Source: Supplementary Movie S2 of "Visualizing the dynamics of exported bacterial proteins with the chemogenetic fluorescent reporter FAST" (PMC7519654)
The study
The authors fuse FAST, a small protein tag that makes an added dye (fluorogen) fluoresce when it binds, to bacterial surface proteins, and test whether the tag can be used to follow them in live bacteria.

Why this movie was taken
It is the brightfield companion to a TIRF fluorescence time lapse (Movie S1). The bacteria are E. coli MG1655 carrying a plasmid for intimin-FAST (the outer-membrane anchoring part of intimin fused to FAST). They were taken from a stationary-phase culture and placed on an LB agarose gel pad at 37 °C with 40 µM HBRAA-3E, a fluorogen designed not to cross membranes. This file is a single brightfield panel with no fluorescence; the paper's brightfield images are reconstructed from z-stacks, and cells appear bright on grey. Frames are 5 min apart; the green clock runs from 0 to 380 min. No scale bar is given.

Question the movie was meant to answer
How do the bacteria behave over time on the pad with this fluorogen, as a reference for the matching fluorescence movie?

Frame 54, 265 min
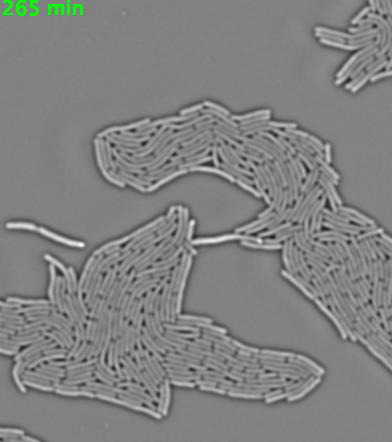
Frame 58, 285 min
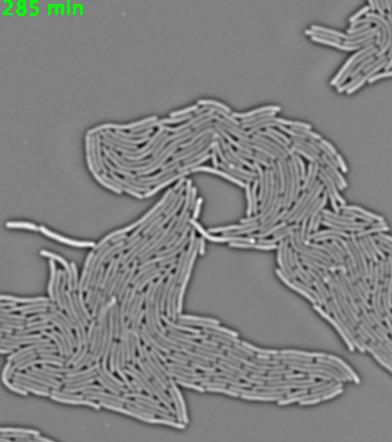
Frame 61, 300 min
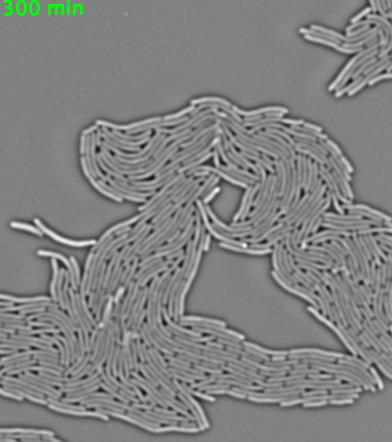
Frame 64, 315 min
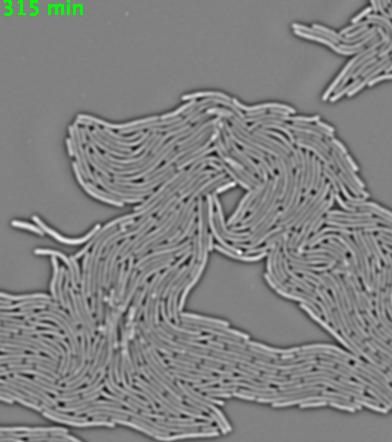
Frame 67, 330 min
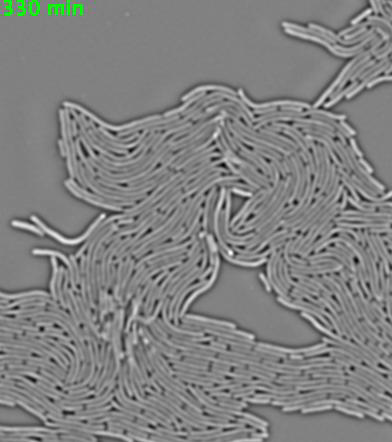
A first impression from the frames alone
Sisters of one rod grow very unequally, before and after separation. Frames: the colony-facing half lengthens into a long, curved filament while the other half stays almost constant for about two hours, although both sit at the same open edge. Inference: unequal inheritance of damage, aggregates, plasmid or membrane-protein load, or a very local environmental difference. If the load differs, per-cell intimin-FAST signal could differ sharply between sisters.

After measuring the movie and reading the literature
One bacterial twin nearly stops, its sister elongates
In one of two dividing solitary E. coli rods, one daughter almost stopped growing while its sister more than tripled in length without visibly dividing; both daughters of the other rod stopped, so the sister that kept growing is one of four, and the cause was not tested.

The cause of this finding could not be tested: the movies carry no damage, DNA, viability or pole-history marker and no laser-off control. What is seen rests on two solitary rods and four daughters in one movie.

The named rod came from stationary phase and pinches early but separates only after nearly five hours. Tracing confirms the first reader: from 240 to 375 min the outer half goes from 30.8 to 33.9 px and the colony-facing half from 39 to 127 px with no visible division. Both ends of the short cell are visible, so overlap does not hide growth.

The history qualifies it. Both halves stalled at 45-155 min and restarted near 165 min, gaining 1.39- and 1.44-fold by 240 min. They were not strictly equal: the later grower was faster at 0-30 min (when the dividing point is uncertain) and at 160-200 min (0.35 against 0.22 per h). The septum deepened at about 200-220 min and the large gap opened at about 240 min. That order is from one pair, and closure was not measured.

The second rod also stalled and restarted, then divided into 21 and 72 px daughters that stayed flat for 100 min or more. Thus 3 of 4 daughters stopped or nearly stopped, the sister that elongated is 1 of 4, and the unequal outcome is 1 of 2 divisions. The one colony measured also slowed after 75 min (0.92 to 0.39 per h), which hints at a field-wide stress. Against light dose alone, colonies in the brightest part of the TIRF field kept growing. Non-growing objects in S4 may be dying and do not count as a repeat.

The TIRF movie does not show a sharp load difference: the outer half was about 1.5 times brighter before the split (5.3 against 3.6) and equal afterwards (4.1 against 4.3), with empty controls near zero. In a dim, unevenly lit corner this neither proves nor excludes a load effect. The bright pole is on the growing sister, against a simple aggregate reading.

The passages read of the paper do not discuss sisters; Fig. S5, which plots this experiment, was read by caption and axes but not viewed as an image. The nearest opened paper reports arrest of old-pole daughters beside growing sisters under damaging light; related work links stationary-phase damage to delayed regrowth. New here is only one undescribed instance. Stress or damage arrest is my best reading, about 50%; septum closure as trigger is about 15%. A useful test would image many late-dividing rods with and without laser, with pole history and a DNA label.

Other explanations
1) Unequal plasmid or intimin-FAST load (about 10%): TIRF contrast over flanks L 5.3±0.2, R 3.6±0.1 (frames 34-48), L 4.1±0.4, R 4.3±0.3 (49-57), shifted empty masks within about 0.3 of zero. For: L is about 1.5 times brighter before it stops. Against: the gap vanishes afterwards. Dim corner, uneven light, compressed movie; not a plasmid count, so not excluded. 2) Unequal chromosome inheritance or DNA damage (about 15%): For: R does not divide; the second rod divided 21:72. Against: many other cells elongate too. No DNA channel. 3) Local environment (about 15%): For: R faces the colony; R was ahead early. Against: L stays near-flat while lying beside R at 315-375 min; both daughters of the second rod, close to colonies, arrest. 4) Tracing, focus or overlap (under 3%): L's ends are visible and the change far exceeds the 4 px error. 5) R mis-linked to a neighbour (under 3%): followed with its bright tip. Remainder: unknown.

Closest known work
Nearest: PMC6532838 (passages opened): under phototoxic light E. coli old daughters arrest while new daughters continue. Same: one sister stops, the other grows, under repeated light. Differs: many lineages with known poles in microfluidics; here one pair, poles unknown, stationary-phase start, and the grower becomes an undivided filament. PMC8858994 (passages opened): immediate, delayed or absent regrowth, polar foci, model giving one daughter all damage. Differs: there foci dissolve on regrowth; here the bright tip persists on the grower and cells restart, then stop. PMC11963536 (passages opened): asymmetric damage and growth arrest near stationary phase. PMC11578582 (passages opened): graded old/new differences of a few percent. PMC6792439 (passages opened): ageing without stress. PMC7193368 (passages opened): blue light arrests E. coli. PMC10899753 (abstract opening only): plasmid loss and filamentation in a ccd system. What is left as new: only this undescribed instance of shared stall, restart and split.

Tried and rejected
Hidden growth of L: rejected. Sharp FAST difference: not found, modest early excess in L. My first claim of equal relative growth to 240 min: withdrawn, R was modestly ahead. L as the single odd cell: rejected, 3 of 4 daughters stop. S4: no dividing solitary rod; its top pair never grows but dims and loses area (290 to about 200 px) and its bottom object fragments in the mask and looks granular, so they may be dying and are not counted as support. Total-area curve unreliable after about 165 min. TIRF script failed; a check included flare frame 39; a check is used.

